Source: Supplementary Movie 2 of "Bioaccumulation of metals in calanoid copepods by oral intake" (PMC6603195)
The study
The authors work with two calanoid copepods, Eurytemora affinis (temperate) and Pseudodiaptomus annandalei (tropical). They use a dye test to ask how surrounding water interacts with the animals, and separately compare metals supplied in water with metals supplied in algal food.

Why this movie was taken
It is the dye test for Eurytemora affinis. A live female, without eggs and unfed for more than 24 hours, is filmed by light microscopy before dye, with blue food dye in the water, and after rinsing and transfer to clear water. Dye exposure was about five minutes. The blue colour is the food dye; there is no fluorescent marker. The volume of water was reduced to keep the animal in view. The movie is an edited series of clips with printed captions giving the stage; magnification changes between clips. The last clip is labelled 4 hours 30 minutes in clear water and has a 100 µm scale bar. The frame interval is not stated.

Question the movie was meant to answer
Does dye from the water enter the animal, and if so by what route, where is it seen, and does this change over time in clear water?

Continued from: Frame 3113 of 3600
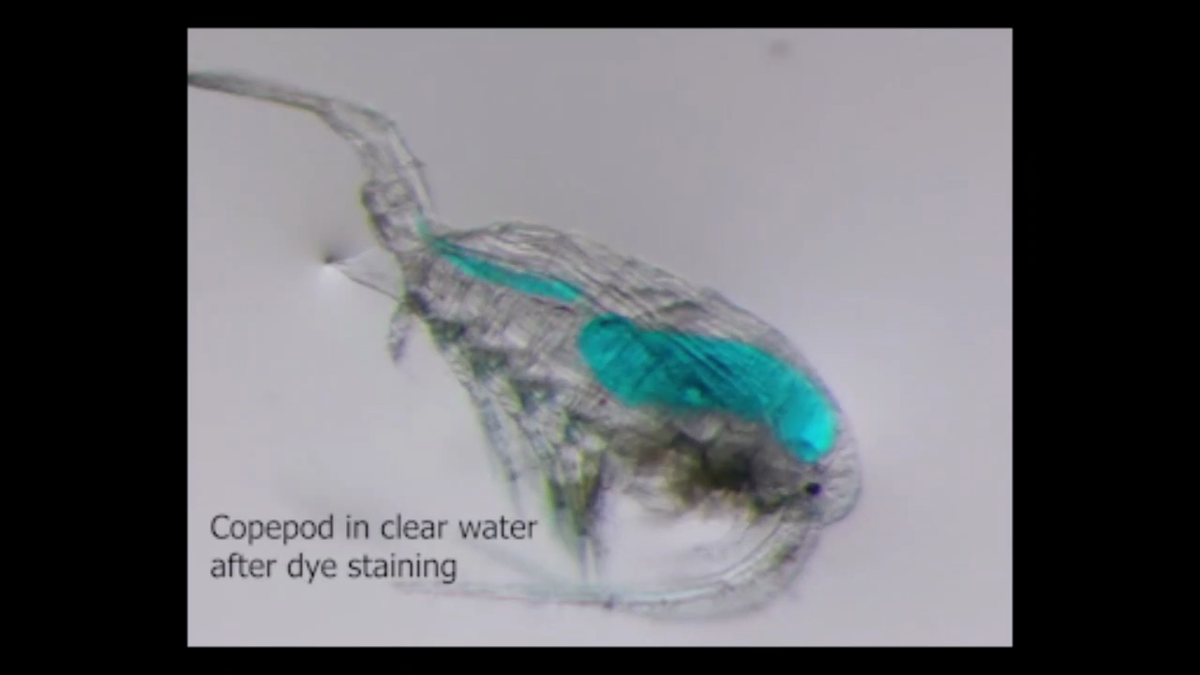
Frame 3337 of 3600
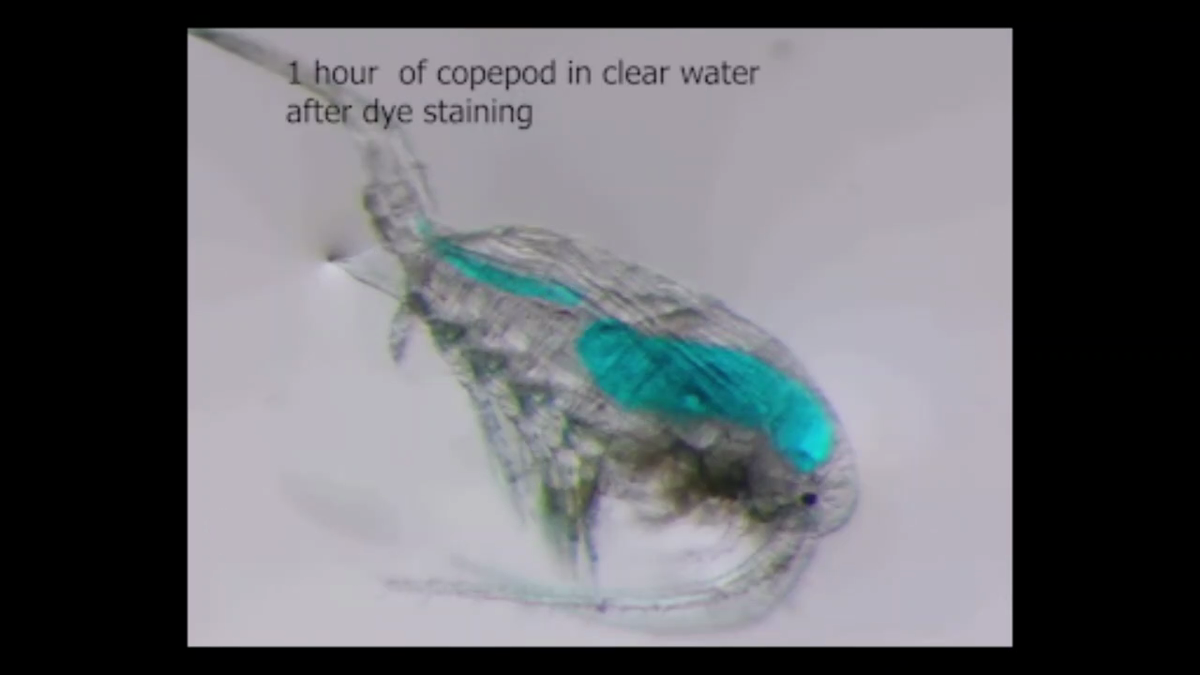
The midgut still holds both portions of dye in a resting state. The front column keeps its outline and depth of dye, changing in area by only about one percent, so no propulsive wave is under way. The rear spindle becomes slightly larger and darker without reaching farther, so at most a trickle is entering it, and a small change of angle or focus could give the same effect.

A caption near the end puts her at one hour in clear water, far longer than the roughly five-minute exposure. Her posture, surroundings and dye run on across that caption without a break, so the same clip continues under it, and these frames cannot be used to measure an hour's change.

The urosome meanwhile repeatedly swings dorsally and partly back, probably through alternating dorsal and ventral longitudinal muscles. The small dye trace at its base tilts with each swing without lengthening. That suggests it lies in the gut just past the junction, so the passage is not perfectly sealed, but bending does not pump dye onward. No plume is evident, and the tissue around the gut stays clear, which fits retention by the gut lining, though traces too dilute to see could have crossed.

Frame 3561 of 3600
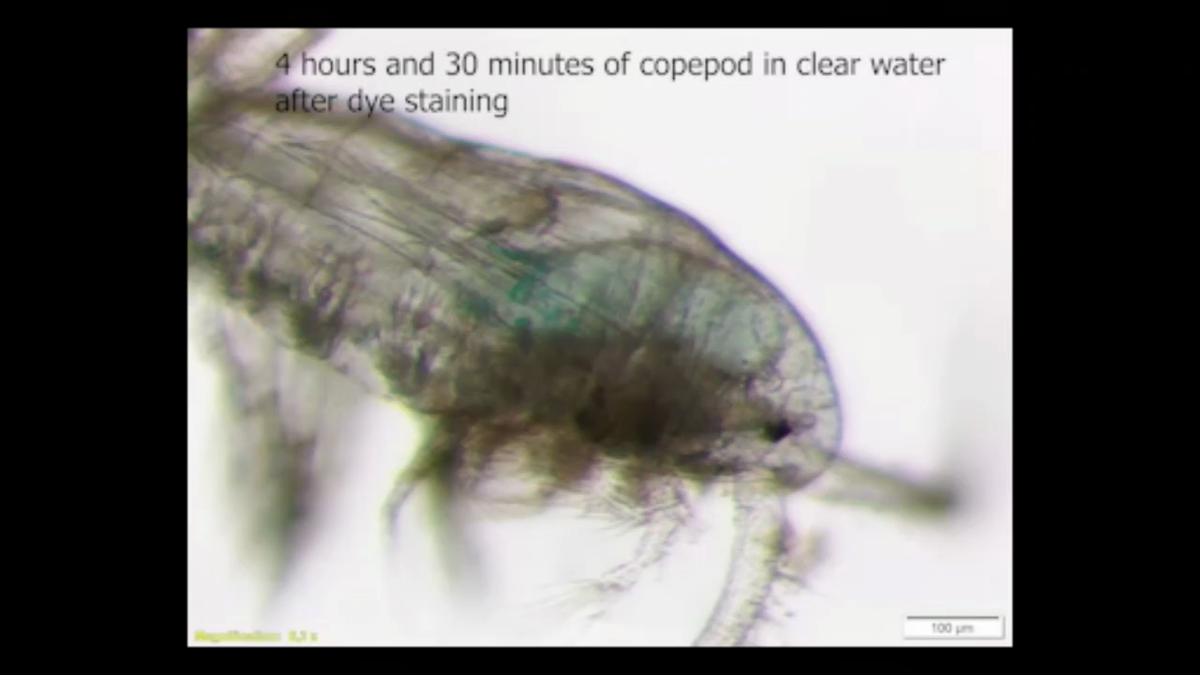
The midgut still holds much dye in the one-hour clip but has cleared most of it by 4 hours 30 minutes, so retention was storage, not permanent staining. At one hour, after a cut, the front column is wider and paler than before, about 0.22 of prosome length, and joins a much fuller rear column through a neck. That rear column now passes the prosome-urosome junction and fills the base of the bent urosome. The gut has therefore taken on more fluid, probably swallowed clear water, and moved dye through the passage that earlier held it back. Within this clip nothing moves.

At 4 hours 30 minutes two apparently still views, at different magnifications, show only a pale tint in the anterior midgut and no rear column. Brighter lighting exaggerates the fading but cannot explain the lost column. Most dye probably left by the anus, helped by dilution, although this was never seen; absorption or chemical fading could contribute. In the companion test on *Pseudodiaptomus*, a faecal pellet does travel down the urosome and leave at the anus while dye advances behind it.

The darkest remnant is a patchy zone at the rear of the tint, with spots about 10-20 µm across. It may be dye bound to or taken into midgut cells, or residue on the lining; the *Pseudodiaptomus* gut keeps a similar dark band. The surrounding tissue shows no obvious dye. Water thus reaches the gut lining without food, most likely by drinking, though the mouth route was not directly seen.

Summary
The copepod's gut is a muscular tube that takes in surrounding water even without food. The undyed female (frames 1–153) moved her limbs and urosome. In dye (about five minutes; frames 157–769) her body stayed paler than the water, but dyed water in the light path hid the gut. After rinsing (775–961), a dense dye column lay in the midgut while the surrounding tissue looked clear. The midgut wall first pinched the column repeatedly without transport (967–1189). After a cut it pushed a portion tailward to the prosome-urosome junction (1195–1501), paused (1729), showed a new distribution across cuts (1753–1849), sent a portion back to the junction (1849–2041), and pinched the column nearly in two (2041–2273). Visceral muscle probably drove this; urosome bending did not. Across later cuts one broad front column appeared (2413–2481), wider but paler than before, so fluid had been added. It was then stored with little movement (2481–3337). In the one-hour clip (3343–3451) the gut was fuller still and dye filled the urosome base. By 4 hours 30 minutes (3457 onward) only a pale anterior tint with darker patches remained, so most had probably been expelled, though expulsion was never seen. Edits prevent measuring rates, and one cut (near 1190) leaves a small doubt that the same female is shown.

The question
The movie answers this partly. It clearly shows that dye enters an unfed female and collects in the gut: the column absent at frame 1 is obvious from frame 775 and outlines the midgut at 1729. No dye is evident in the tissue around the gut, which argues against rapid entry across the trunk cuticle, although traces could be invisible. The swimming legs keep a faint tint through the one-hour clip, which may be dye on the surface or slight uptake there. The route is not shown directly. Drinking by mouth is favoured by the anterior concentration, the observed tailward transport, and the later swelling and dilution of the front column; anal uptake is not excluded. Change over time is clear: redistribution early, swelling and paling by 2413–3451, abundant dye at one hour (3343–3451), and large loss by 4 hours 30 minutes, although lighting and magnification differ.

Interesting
The dyed column becomes wider yet paler (2341, 2479, 3343): from about 0.11 to 0.16 to 0.22 of prosome length. Continued drinking of clear water would do this, and would expose the gut lining to dissolved metals without food. Confidence is moderate, since secretion and cuts intervene. A second dye added after rinsing would test it.

Dye repeatedly stops near the prosome-urosome junction, with only a small trace beyond (1501–3337), even as the urosome bends, but fills the urosome base at one hour (3343–3451). A contracted stretch of gut may gate release, opening when the gut is fuller. Confidence is moderate; muscle staining of the junction and continuous, time-stamped filming through expulsion would test it. Headward flow is likewise possible but occurs only across cuts.

Patchy dye, in spots about 10–20 µm across, remains at the rear of the tinted region at 4 hours 30 minutes (3561), and the companion *Pseudodiaptomus* movie shows a dark midgut band at one hour. Midgut cells may bind or take up dye, suggesting a site where waterborne substances linger. Confidence is low to moderate, since luminal residue could look similar. Sections, or a fluorescent tracer with confocal imaging and an endocytosis inhibitor, would distinguish these.

